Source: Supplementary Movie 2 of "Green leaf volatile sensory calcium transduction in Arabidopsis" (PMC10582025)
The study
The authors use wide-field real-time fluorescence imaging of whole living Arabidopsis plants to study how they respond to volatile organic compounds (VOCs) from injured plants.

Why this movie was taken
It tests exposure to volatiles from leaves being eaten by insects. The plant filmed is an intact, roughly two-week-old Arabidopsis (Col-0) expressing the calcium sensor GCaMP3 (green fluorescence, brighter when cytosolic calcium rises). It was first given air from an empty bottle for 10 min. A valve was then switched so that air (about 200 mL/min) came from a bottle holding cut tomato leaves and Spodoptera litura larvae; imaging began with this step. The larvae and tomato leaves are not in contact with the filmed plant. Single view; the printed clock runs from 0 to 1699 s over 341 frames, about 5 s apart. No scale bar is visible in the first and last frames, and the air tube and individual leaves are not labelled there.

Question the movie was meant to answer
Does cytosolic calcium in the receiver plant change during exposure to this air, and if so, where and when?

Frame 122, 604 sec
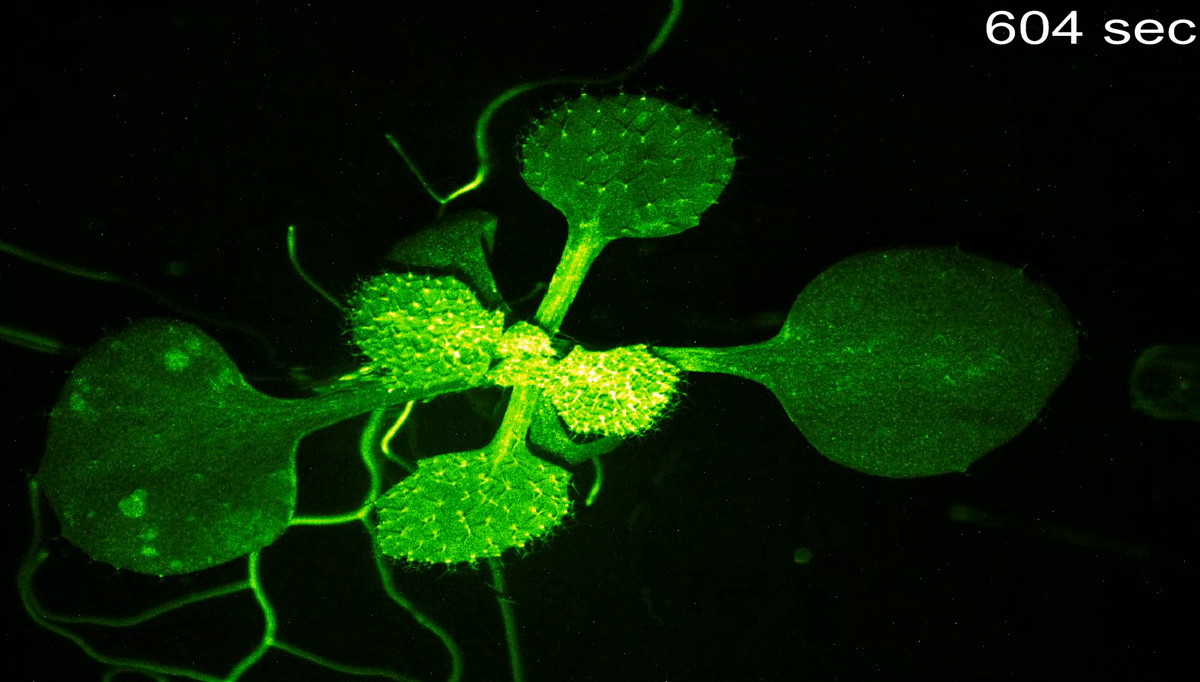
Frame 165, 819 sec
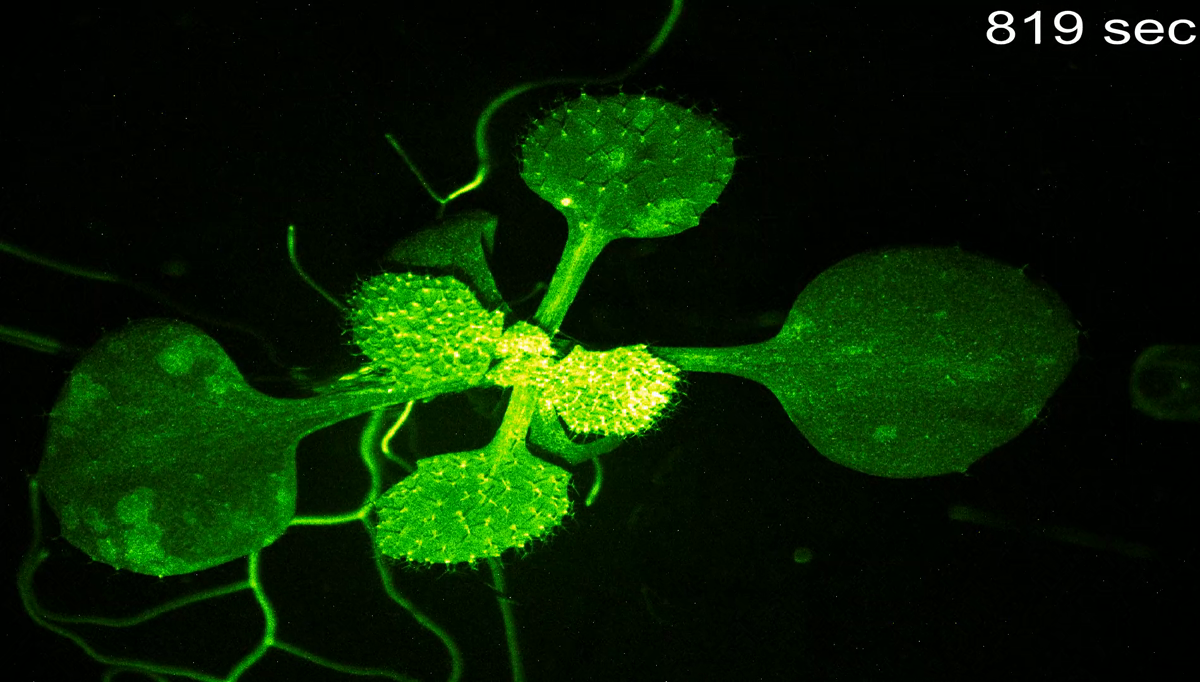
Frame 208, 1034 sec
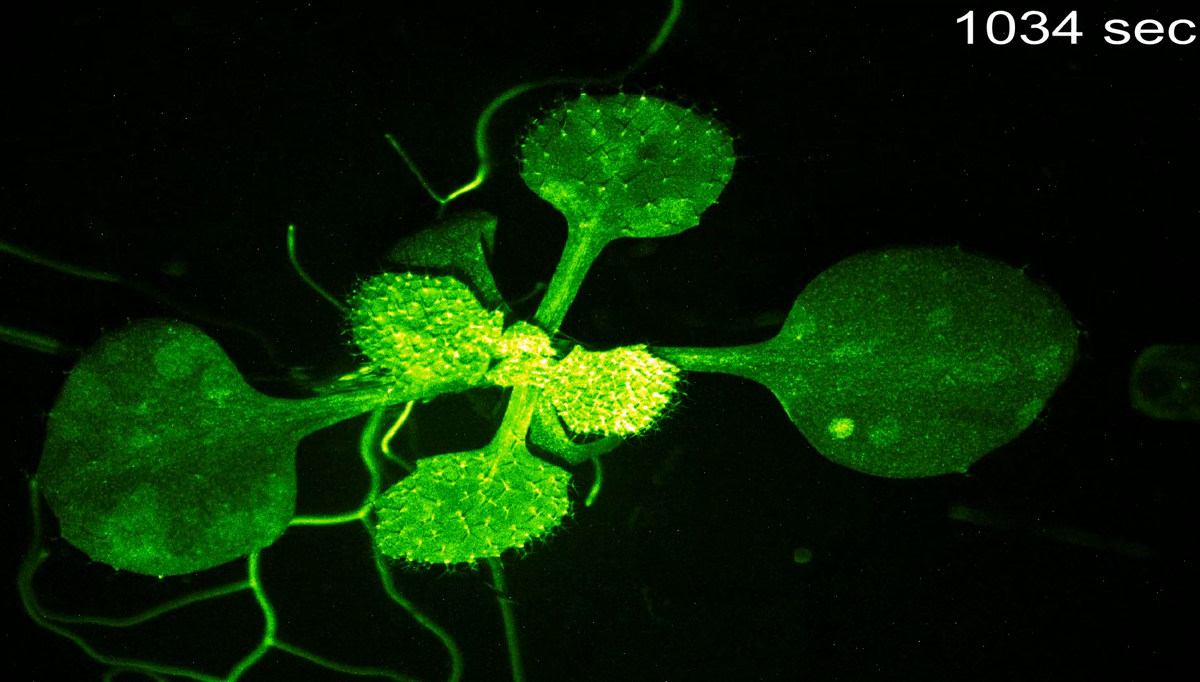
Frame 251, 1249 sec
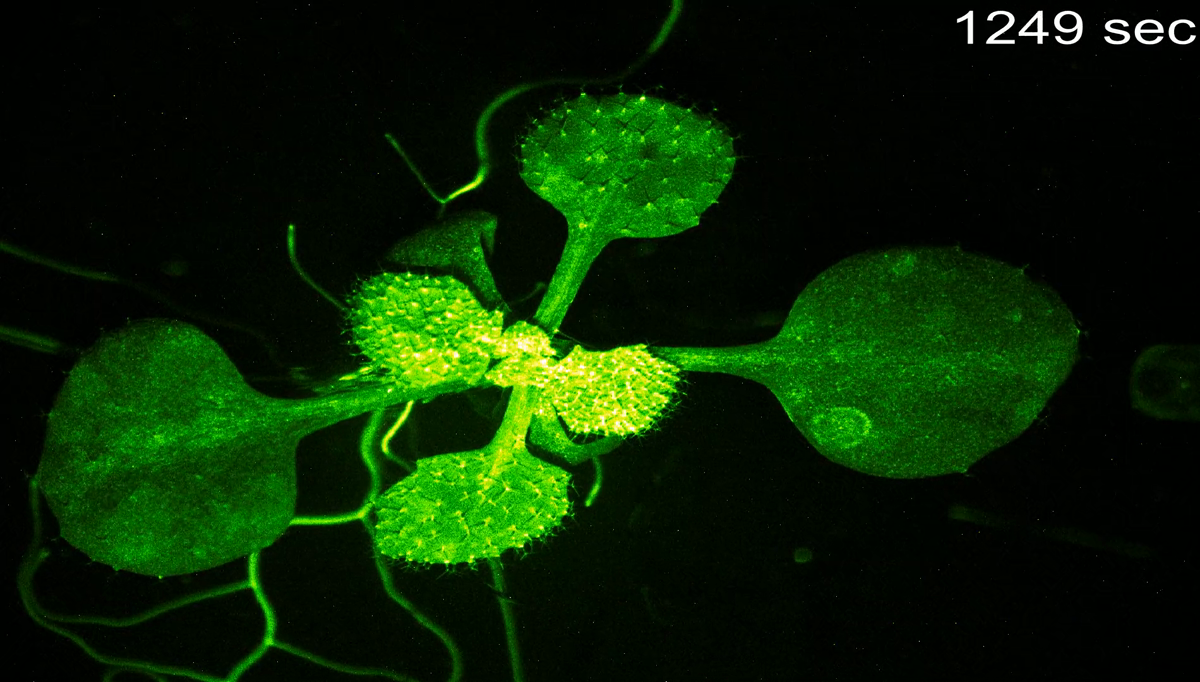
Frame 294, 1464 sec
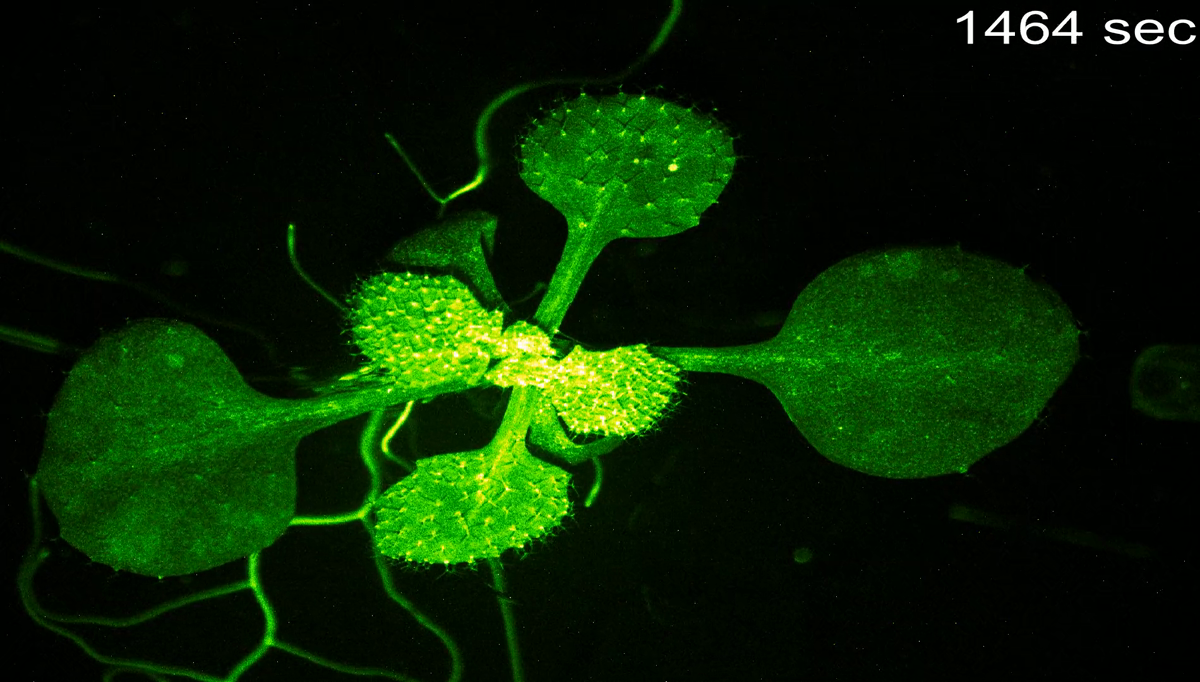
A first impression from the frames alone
One point launches a ring that keeps its pace while weakening, then dies inside the blade. Seen: a pinpoint of GCaMP3 signal starts at about 925 s, grows into a disc, hollows from about 1140 s, is a thin ring by 1249 s, breaks into arcs by 1319 s and is gone by 1359 s. My notes record a nearly constant outward pace to about 1200 s while the rise at the edge falls to about a tenth of the central rise. Established: passive diffusion from a point should slow with distance, and a fully regenerative wave should keep its strength. Inference: constant speed with falling amplitude fits neither, and suggests a relay that loses strength at each cell, or a travelling chemical trigger with a weakening response. No injury or contact is visible at the origin.

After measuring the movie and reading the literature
A fading calcium ring crosses an unwounded leaf
In one leaf exposed to air from caterpillar-chewed tomato leaves, a tiny spot sent out a single ring of raised calcium that grew about half a millimetre at a roughly steady pace while fading, and the starting spot stayed bright to the end of the film.

Cause comes first because it is untested: there is no clean-air movie, death stain, second colour or mutant, so neither volatile dependence nor mechanism can be shown. What follows is one event in one leaf.

At 919-924 s a pinpoint in the tube-side leaf lights up, swells, hollows and becomes a ring that fades by about 1360 s. Duplicate frames, drift and saturation do not explain it. The movie is stretched sideways; corrected against the published scale bar, the ring is nearly circular and about 1 mm wide at 1200 s.

Growth has two phases. A burst covers roughly 150 um in 30 s, the edge almost pauses until about 990 s, then advances. With the front at half of each local peak, it runs from 140 to 580 um at 1.74 um/s (1.62-1.87) while local amplitude drops to about a seventh. So the reader's steady-but-weakening description passes one refuting test. It is not robust: linear beats a delayed square-root at two of four front definitions, is undecided at 75%, and loses at the crest, partly because the inner zone is a plateau. Diffusion starting at onset fails; diffusion from a delayed or sustained source is not excluded.

The origin was unremarkable before, but keeps a dot two to three times brighter than its surroundings to the end. That weakens 'no injury is visible' without proving damage. It is not a general feature: of three other rings sampled exactly at their origin, two returned to baseline and one stayed partly raised.

Spot-to-ring events that die in the blade also occur elsewhere in this plant and in one of four other movies, Movie 3 with homogenised Arabidopsis leaves. All are smaller. Their fits never significantly favour square-root and sometimes favour linear, although median arrivals in five of six lengthen step by step near the centre; weak outer signals make them inconclusive.

Fig. 1b of the source paper points an arrowhead at this ring, but Fig. 1c plots only the leaf average, and the passages read do not describe its dynamics. The nearest known result is the radial wound and touch wave that slows and fits amino-acid diffusion, then a 1.0 um/s concentric wave from a flicked trichome.

My reading is a known kind of wave started by one or a few cells without deliberate injury, at 55%; a decaying relay remains at 25%. What is left as new is this spontaneous-looking case, its two-phase growth and its lasting origin dot.

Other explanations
1. Decaying active relay at steady speed: about 25%. For: half-peak speed 1.80 then 1.91 um/s; linear is favoured at half-peak in 2 of 6 other rings (main f295, Movie 3 f193), one borderline, three undecided, none favouring square-root. Against: main ring at the crest favours square-root; in 5 of 6 other rings the steps between median arrivals lengthen over the inner, brighter radii, and the outer arrivals flatten where the signal is weak, so those linear fits may be contaminated (inference from the a check table, not separately tested).
2. Touch, particle, droplet or small trichome as trigger: about 12%. For: similar speed to the trichome-flick wave; air flow could move debris. Against: nothing seen at the origin before onset and the dot stays; resolution is too low to exclude it.
3. Volatile entering at one patch and diffusing inside: about 6%. For: the source paper favours stomatal entry. Against: sharp single origin, lasting dot, interior recovering during continued exposure.
4. Artefact: below 2%.

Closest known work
PMC9586480 (opened; Bellandi 2022), nearest: needle wound and touch trigger radial calcium waves in Arabidopsis, initial speeds 7.5 and 11.8 um/s, slowing with time, needing GLR3.3, explained by amino-acid diffusion. Same: point origin, radial, local. Differs: no deliberate wound here, slower second phase, no slowing at half-peak.
PMC8904797 (opened; Matsumura 2022): flicking one trichome gives a concentric wave at 1.0 um/s in 35S:GCaMP3 leaves. Same: speed class and shape. Differs: no flick, no visible trichome at the origin.
PMC5614317 (opened; aphid feeding): local elevation spreading at 5.9 um/s. Differs: insect on the leaf, smaller and faster.
PMC10582025 (source, opened): snapshot of this ring, no dynamics.
Titles and openings only: PMC3963930 (finite-range calcium rings in keratinocytes); PMC12187931 (laser-ablation calcium waves in Arabidopsis roots).
LEFT AS NEW: such a ring arising without deliberate injury during volatile exposure, its two-phase growth, and the lasting origin dot; one event.

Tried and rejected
Fixed-brightness area fronts: late radii limited by fading and merging with the older spot. Diffusion starting at onset (t0=922 s): much worse than linear. A simple linear-over-square-root claim: undecided at 75%, reversed at the crest. CORRECTION to my first draft: I wrote that the other rings favour slowing. The fits do not say so: square-root is significantly favoured in 0 of 6 at any definition, and linear is favoured in 2 of 6 at half-peak and 4 of 6 at 75% and at the crest. I also wrote that the lasting dot occurs in this event only and that the other spots return close to baseline; the centre samples in a check missed the true origin by about 9 px for main f166 and f295 and 3-4 px for main f232 (origins), so that comparison holds only for the three Movie 3 rings with a verified origin. A matched count of new lasting dots without rings was not made. Automatic spot detection was dominated by young-leaf flicker and printed clocks and was used only to choose events to view. Events main f329 and Movie 1 f99 and f311 were dropped as young tissue or petiole. Radii in other movies use the main-movie scale and, for Movie 3, are uncalibrated.

